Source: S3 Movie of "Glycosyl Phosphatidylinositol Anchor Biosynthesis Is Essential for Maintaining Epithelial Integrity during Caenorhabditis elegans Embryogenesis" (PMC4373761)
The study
The authors use a temperature-sensitive mutant of pigv-1, an enzyme that helps make the GPI anchors holding some proteins on the outer face of the cell membrane, to ask what GPI-anchored proteins do during Caenorhabditis elegans embryogenesis.

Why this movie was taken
It is the wild-type reference for a companion movie of a pigv-1(qm34) embryo with the same marker. The embryo expresses HMP-1::GFP (HMP-1 is the worm alpha-catenin), used as a marker of epidermal apical junctions. Single panel, one fluorescence channel, apparently shown with inverted contrast (signal dark on a light background); parts of neighbouring embryos are also in view. Filming starts at the beginning of elongation, the stage when the embryo changes from a bean to a worm shape. Spinning-disk confocal; whether frames are projections is not stated for this movie. The printed clock runs from 0 to 366 min over 62 frames, about 6 min apart. Temperature, orientation and scale are not given for this movie.

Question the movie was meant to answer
How do the shape of a wild-type embryo and its epidermal cell junctions change from the start of elongation onwards?

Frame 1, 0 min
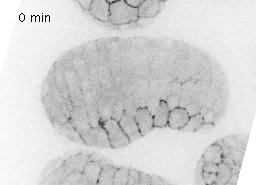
This is a wild-type worm embryo about to be reshaped by its epidermis, a single cell layer arranged as dorsal, lateral (seam) and ventral cells joined by apical belts. HMP-1, the worm α-catenin, links the cadherin complex in those belts to actin, so HMP-1::GFP outlines epidermal cells; it shows where junctions are, not how much force they carry. From other work, actomyosin contraction, strongest in the seam cells, squeezes the embryo's circumference, while circumferential actin bundles in dorsal and ventral cells transmit the force. Internal pressure turns that squeeze into lengthening. Later elongation also needs muscle activity. The movie sets the normal course against which loss of GPI-anchored proteins in pigv-1 can be judged.

Elongation has barely started: the body is still a stout ovoid with one shallow indentation, probably ventral. A single row of cells along that side, very probably the seam seen obliquely, is already joined by junctions, yet these cells are still rounded or taller around the circumference than they are long. HMP-1 is uneven along their borders, concentrated at some vertices and in one comb-like patch. The broad, probably dorsal surface shows only faint transverse borders; dorsal cell fusion may have removed junctions there, or they may lie out of focus.

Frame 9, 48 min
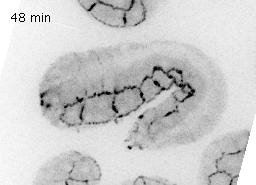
The epidermis has started converting circumferential squeeze into length. The tail has bent ventrally and grown forward until its tip lies beneath the midbody, roughly the 1.5-fold stage or slightly beyond. The seam is now laid out as a single file of nine or ten cells from head to tail. At 24 min the mid-body cells are about twice as tall around the body as they are long; by 42 min they are about as long as tall and one posterior cell is already lengthened along the body axis, as expected if seam actomyosin shortens them circumferentially.

HMP-1 at the most strongly marked junctions roughly doubles over the first 42 min while the background stays flat, especially at seam–seam borders, which become thick and short. Packing the same junction into less length would do this, and the row turning into view contributes. It need not mean more tension: in other work the force carried by HMP-1 falls between 1.3-fold and 1.5-fold (PMC5821396). The beaded seam–dorsal border may mark sites where actin bundles attach.

Between 42 and 48 min the seam row shifts abruptly ventrally and crowds at the bend, while the tail tip barely advances. The embryo has probably rolled, perhaps with early muscle twitching, so foreshortening complicates cell shapes there.

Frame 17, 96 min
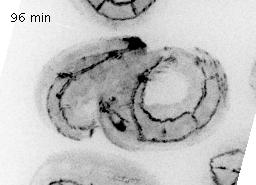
The epidermis has carried elongation past two-fold, and body-wall muscle has very probably begun contracting. The tail tip nears the head by 60 min and lies alongside it by 66 min, roughly two-fold; by 96 min the thinner body is thrown into tight bends and overlapping loops, probably between two- and three-fold. Between 54 and 60 min the seam swings from the flank to the edge of the embryo, and from 66 min onward each six-minute step shows a different face. That is too abrupt for epidermal lengthening alone, and it fits other work placing the start of muscle activity at about 1.7- to 1.8-fold (PMC11189629).

Seam cells are about one and a half times longer than tall at 66 min, partly because they are tilted, and two to three times by 90 min. Their lengthwise junctions are then straighter and more continuous, while seam–seam borders remain short and thick. In other work the same two phases appear: seam–seam borders shorten until two-fold, and after that mainly the lengthwise borders grow (PMC5821396). Rolling prevents following individual cells. Muscle pulling through hemidesmosomes is known to signal to the epidermis and, with actin remodelling, helps lock in each increment of length.

The intense HMP-1 patch at the anterior end, encircled by faint arcs at 78 min, is probably the crowded junctions of the nose and mouth.

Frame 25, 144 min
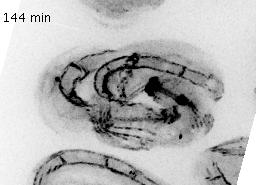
The epidermis keeps lengthening the worm inside a fixed eggshell, so the body must fold more tightly. By 144 min several thin lengths lie alongside and across each other, probably around three-fold or slightly beyond. The seam cells carry this shape change unequally: at 102 min one is nearly four times longer than it is tall, while cells visible at 114 min are only about two to three and a half times, and at 126 and 138 min one looks five times or more, though a tilted view makes it look narrower. By 144 min the visible seam strips are mostly narrower. The file stays continuous wherever it can be followed, with HMP-1 still strong at seam–seam borders, so adherens junctions appear to hold while cells stretch.

Muscle is probably now flexing and rolling the worm vigorously, since pose changes at every time point. The repeated, parallel junctions at 102, 108, 126 and 144 min probably reflect movement during acquisition rather than new borders. At 144 min the dense HMP-1 patch connects to a second one by a narrow tract, possibly pharyngeal apical junctions behind the mouth.

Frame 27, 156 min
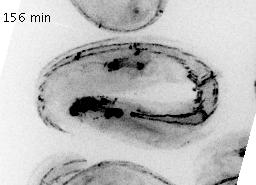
The embryo is still moving and may still be lengthening, but the step over these 12 minutes is too small to separate from the change of pose. At 150 min the body lies in a broad hairpin that gives a good side view of the seam. One cell there is about four times longer than tall, no clear gain on the nearly four-fold cell at 102 min, and since cells differ and cannot be followed from pose to pose this neither shows nor excludes further stretching. By 156 min the file follows the eggshell in long arcs and looks narrower, partly because it is seen obliquely.

The seam–seam borders stay short and strongly HMP-1-positive. At 156 min the inner seam border is ragged at the sharp bend, perhaps because junctions buckle on the compressed side, though movement during acquisition could break it up too.

Two separate pairs of dense HMP-1 patches are now visible. One could be mouth and pharynx and the other hindgut, or one organ may have been captured twice as the worm moved, which their similar layout would fit, so my pharynx reading remains tentative.

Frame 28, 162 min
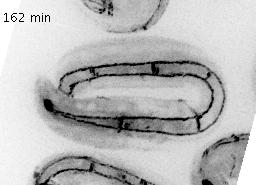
The worm has rolled and flexed again, very probably through its own muscle activity, and now lies with one seam file almost side-on in a long hairpin. Most of the change since 156 min is therefore pose. The clearer view still shows how far the epidermis has come: three well-displayed seam cells are about four to six times longer than tall, so the stretching is shared along the file.

HMP-1 forms nearly unbroken lengthwise seam borders, while seam–seam borders remain short and dense, so the junctional belts look connected from cell to cell. Most of this border is at the limit of the display, so fine gaps in HMP-1 would be hidden. The smooth inner border at the broad bend suggests that the raggedness at 156 min was reversible buckling or movement during acquisition, not lasting damage. Paired seam–seam lines probably reflect movement too.

The file tapers toward one dense HMP-1 patch, with a narrow tip projecting beyond. This is probably the tail, making hindgut a likely identity for this patch.

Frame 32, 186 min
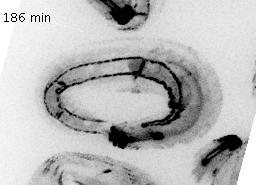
The worm keeps flexing and rolling, very probably by muscle contraction, and I cannot resolve further elongation over these 24 minutes. Repeated junction lines at 168 and 174 min suggest movement during acquisition. By 180 min the body follows the eggshell in a broad loop, and the dense HMP-1 patches stay almost in place to 186 min while the seam–seam borders shift along the loop. The trunk has probably bent, rolled or slid around a fairly steady head, though the opposite seam file may have come into view. The long seam cells remain roughly four to five times longer than tall.

At 186 min the inner seam border is thickened and scalloped at the tight bend, while the outer border is smoother. This revives buckling on the compressed side, which I had left open against movement.

The larger patch joins a smaller one by a narrow tract, and a neighbouring embryo shows a similar arrangement. This strengthens the mouth-and-pharynx reading, unlike the single patch in the probable tail at 162 min.

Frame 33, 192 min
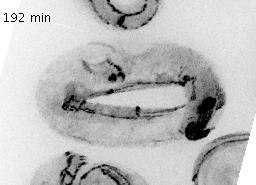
The worm has rolled and shifted along the eggshell again, very probably by muscle contraction, so this six-minute change is mainly posture and no further lengthening can be measured. The head did not stay put: the probable mouth and pharynx patches have moved to one end of the egg, so its steadiness from 180 to 186 min was only a pause. They also lie closer together, most simply because the head is now tilted.

The seam cells appear as thinner strips, largely because they are seen obliquely. HMP-1 still forms continuous borders along the straighter lengths and a dense seam–seam border, but junctions look crumpled where the body turns sharply. That recurrence at bends favours reversible buckling, although movement during acquisition could contribute.

A second, much smaller pair of HMP-1 spots lies near a beaded border and a rounded body contour. This could be the tail with hindgut junctions, but the frame does not establish that.

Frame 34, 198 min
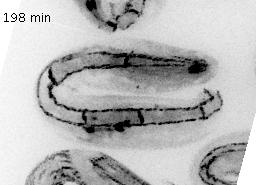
The worm has rolled and flexed again, very probably by muscle contraction, laying one seam file almost side-on around a hairpin. Posture therefore explains most of the change, and the thin strips at 192 min were largely an oblique view. The best-displayed seam cells are roughly four to five times longer than tall, as at 162 min, so no further stretching can be resolved.

The seam cell spanning the bend gives the best evidence yet for buckling: its inner border is scalloped while its outer border is smooth. Nearby seam–seam borders are crisp and single, so movement during acquisition is a weaker explanation here. Junctions probably fold reversibly on the compressed side.

Along the straighter arm, HMP-1 is beaded with small gaps, perhaps reflecting clustering at actin-bundle attachments, yet the dense seam–seam borders still link the cells. The file tapers toward a dense HMP-1 patch at one body end, but whether this is mouth or hindgut is unclear.

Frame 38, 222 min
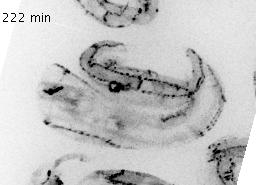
The worm keeps rolling and flexing, very probably through muscle contraction, and no further lengthening can be resolved. From 198 to 216 min it passes through a series of hairpins; at 210 min the best-displayed seam cell is about four to five times longer than tall, as before. By 222 min it has coiled more intricately, so the seam appears as short, separate lengths where it turns out of view, not because the file has broken.

HMP-1 looks more beaded along the lengthwise borders at 216 and 222 min. Clustering at actin-bundle attachments under stretch could explain this, but tilt, motion or a dimmer signal, which lets gaps show, could too.

At 210 min a fine junction links a seam–seam border to a dense HMP-1 spot near the body's edge, possibly a ventral epidermal border reaching the excretory pore. At 216 min a faint zigzag line runs beside the seam toward a dense HMP-1 cluster, probably the ventral midline where left and right epidermal cells meet. At 222 min one dense patch resolves as a ring, as expected for apical junctions encircling a tube viewed end-on. Mouth or hindgut is plausible, but its identity is uncertain.

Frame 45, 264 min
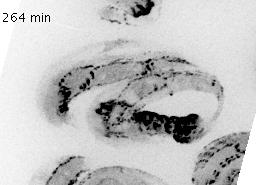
The worm keeps flexing and rolling, very probably by muscle contraction, inside an egg it already fills with folds. In the clear hairpin at 240 min a well-displayed seam cell is about five times longer than tall, and two at 246 min are under four times, so no further lengthening can be resolved and cells plainly differ.

HMP-1 is beaded along the lengthwise borders from 228 to 258 min, even where seam–seam borders are crisp. This makes movement or tilt a weaker explanation, but the signal is also dimmer than in earlier frames, where saturation could have hidden gaps, so a change in HMP-1 clustering is possible and not established.

The huge, knobbly HMP-1 mass at 264 min is unlikely to be new α-catenin accumulation. The same embryo's seam–seam borders are split into repeated spots, and a similar bar in a neighbour at 252 min is gone by 258 min. Dense mouth, pharynx or hindgut junctions were probably recorded repeatedly as the worm moved.

A dense ring is visible again at 228, 246 and 258 min, lying along the body's side and joined to fine junctions at 258 min. If it is the one seen at 222 min, an opening on the ventral side such as the anus becomes likelier than the mouth, though still unproven.

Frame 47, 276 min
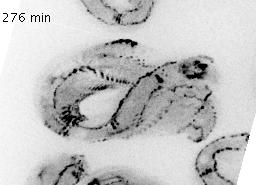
The worm is still flexing and rolling, very probably by muscle contraction, and it passes from long arcs at 270 min to body lengths that cross at 276 min. The best-displayed seam cell is about four to five times longer than tall at 270 min. Another looks only about three times at 276 min, probably because of tilt or natural differences between cells, so I see no evidence of lengthening or of lost elongation.

The huge HMP-1 mass is gone by 270 min, which supports repeated recording of a moving dense junction over real α-catenin accumulation. At 276 min the border near one bend breaks into evenly spaced bars and a nearby region into streaks, while the crossing seam cell keeps a coherent outline. Part of the body probably moved during acquisition while another part stayed nearly still, though junction folding could contribute. Such bars should not be counted as actin-attachment clusters.

A hollow HMP-1 cluster inside a rounded body end is probably the mouth or pharynx seen obliquely, but hindgut is not excluded.

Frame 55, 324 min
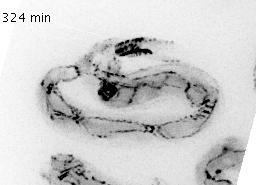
The seam cells change outline in this interval, while the worm keeps changing pose, very probably through muscle contraction. Until 246 min traced cells were nearly even in height along their length. At 282 min one already bulges mid-cell and another tapers to a narrow end, at about three times longer than tall; at 288 min they are parallel-sided again, and by 324 min some bulge to about twice the height of their ends, or taper to one narrow contact. Because tapered cells recur in different poses, seam cells may be remodelling ahead of larval life. Bending, axial compression and viewing another part of the file could also contribute, so it does not show the body shortening. The short, rounded cells at 300 and 306 min may be head seam cells, crowded cells at a bend or, since V5 divides late in the embryo to give Q (PMC4764590), recent daughters.

Dense HMP-1 at the narrowed contacts suggests the file stays joined. Fine zigzag lines at 294 and 318 min carry side branches, some joining the seam's edge. They are probably the ventral midline and borders of the ventral epidermal cells; the wavy lines at 306 and 312 min may be the same, though bending could ripple them.

The compact HMP-1 ring in a rounded body end at 324 min favours the mouth, though hindgut remains possible. The repeated bars elsewhere again suggest movement during acquisition. One neighbour has left its place by 324 min, probably by hatching.

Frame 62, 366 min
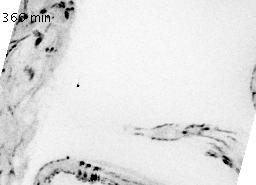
The worm has very probably hatched between 360 and 366 min: the place it occupied throughout the movie is empty at 366 min, while a neighbouring embryo below still appears in about the same place. Up to 348 min its body curls around an egg-shaped outline. At 354 min it takes a looser S-shape and at 360 min lies in stacked folds, but both still fit within the space of the egg, so I see no sign that the shell gave way earlier. Free worms pass beside the egg at 342 and 348 min, so others had already hatched, and the worms at the margins at 366 min cannot be matched to this one. In other work, a chitinase that degrades the shell is needed for hatching (PMC8174485); rupture itself is not visible here.

HMP-1 still joins the seam file until it leaves. Seam cells taper toward narrow contacts at 336 and 348 min and are lens-shaped at 354 min. The taper now recurs in an egg-hugging curl and an S-shape alike, so posture alone is a weaker explanation and remodelling a stronger one. At 360 min fine HMP-1 borders outline non-seam cells beside the seam and meet along a line, probably ventral epidermal cells at the midline, supporting the reading of the earlier fine branches.

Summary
The epidermis reshapes the worm embryo by squeezing its circumference, and HMP-1 (α-catenin) couples the junctions to actin so that cells change shape without separating. In other work, seam actomyosin drives early elongation, and muscle pulling with actin remodelling sustains it later.

At 0 min the embryo is a stout ovoid with a single row of rounded or circumferentially tall seam cells. By 42-48 min many seam cells are about as long as tall or longer, HMP-1 at the strongest junctions has roughly doubled, and the tail has folded beneath the midbody (about 1.5-fold). By 60-66 min the tail reaches the head (about two-fold), and abrupt pose changes from 54-60 min onward indicate probable muscle activity. Seam cells are about 1.5 times longer than tall at 66 min, two to three times at 90 min, nearly four times at 102 min in the best view, and about four to six times at 162 min. From then until about 270 min the worm keeps flexing, with traced cells between about 3.5 and 5.5 and no resolvable further lengthening. From 282 min tapered or lens-shaped seam cells recur. The worm leaves its place between 360 and 366 min, very probably by hatching.

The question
The movie answers this partly. It clearly shows a wild-type embryo turning from an ovoid into a thin, folded worm (0, 48, 96 and 144 min). Seam cells change from rounded or tall to long strips (0, 42, 90, 102 and 162 min). Their lengthwise junctions straighten, seam-seam borders stay short and dense, and the file remains joined wherever it can be followed. It gives no reliable elongation rate or final length, because rolling and folding prevent tracking after about 60 min. Dorsal and ventral junctions are mostly faint, though ventral borders appear at 216, 294, 318 and 360 min. It does not measure tension, and without the companion movie it says nothing about what GPI-anchored proteins do.

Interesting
1. Inner seam borders become scalloped at tight bends while outer borders stay smoother (186 and 198 min; smooth again at a broader bend at 210 min). Junctions may buckle reversibly under compression. I am moderately confident. Fast volumetric imaging of one bend, with muscle paralysed or active, would test this.

2. Lengthwise borders look beaded from about 198 min, even beside crisp seam-seam borders, and nearly unbroken at 162 min. Much of that contrast may be display saturation, since the 162 min borders are mostly clipped and the unclipped borders at 42 min are uneven too; beading at 288 min is harder to dismiss. HMP-1 may cluster where actin bundles attach, although other work finds that HMP-1 strengthens junctions and does not itself anchor the bundles (PMC5821396). Confidence is low. Unsaturated dual imaging with an actin marker in briefly immobilised embryos, plus a second junction marker, would separate these.

3. Seam aspect ratio stops rising measurably by about 126-162 min, long before probable hatching, and from 282 min cells taper toward narrow contacts (282, 324, 336, 348 and 354 min, but not 288 min). Lengthening may slow first and larval remodelling of the seam begin later. Confidence is low to moderate. Tracking identified seam cells in 3D, with body length measured along the midline, would test it.

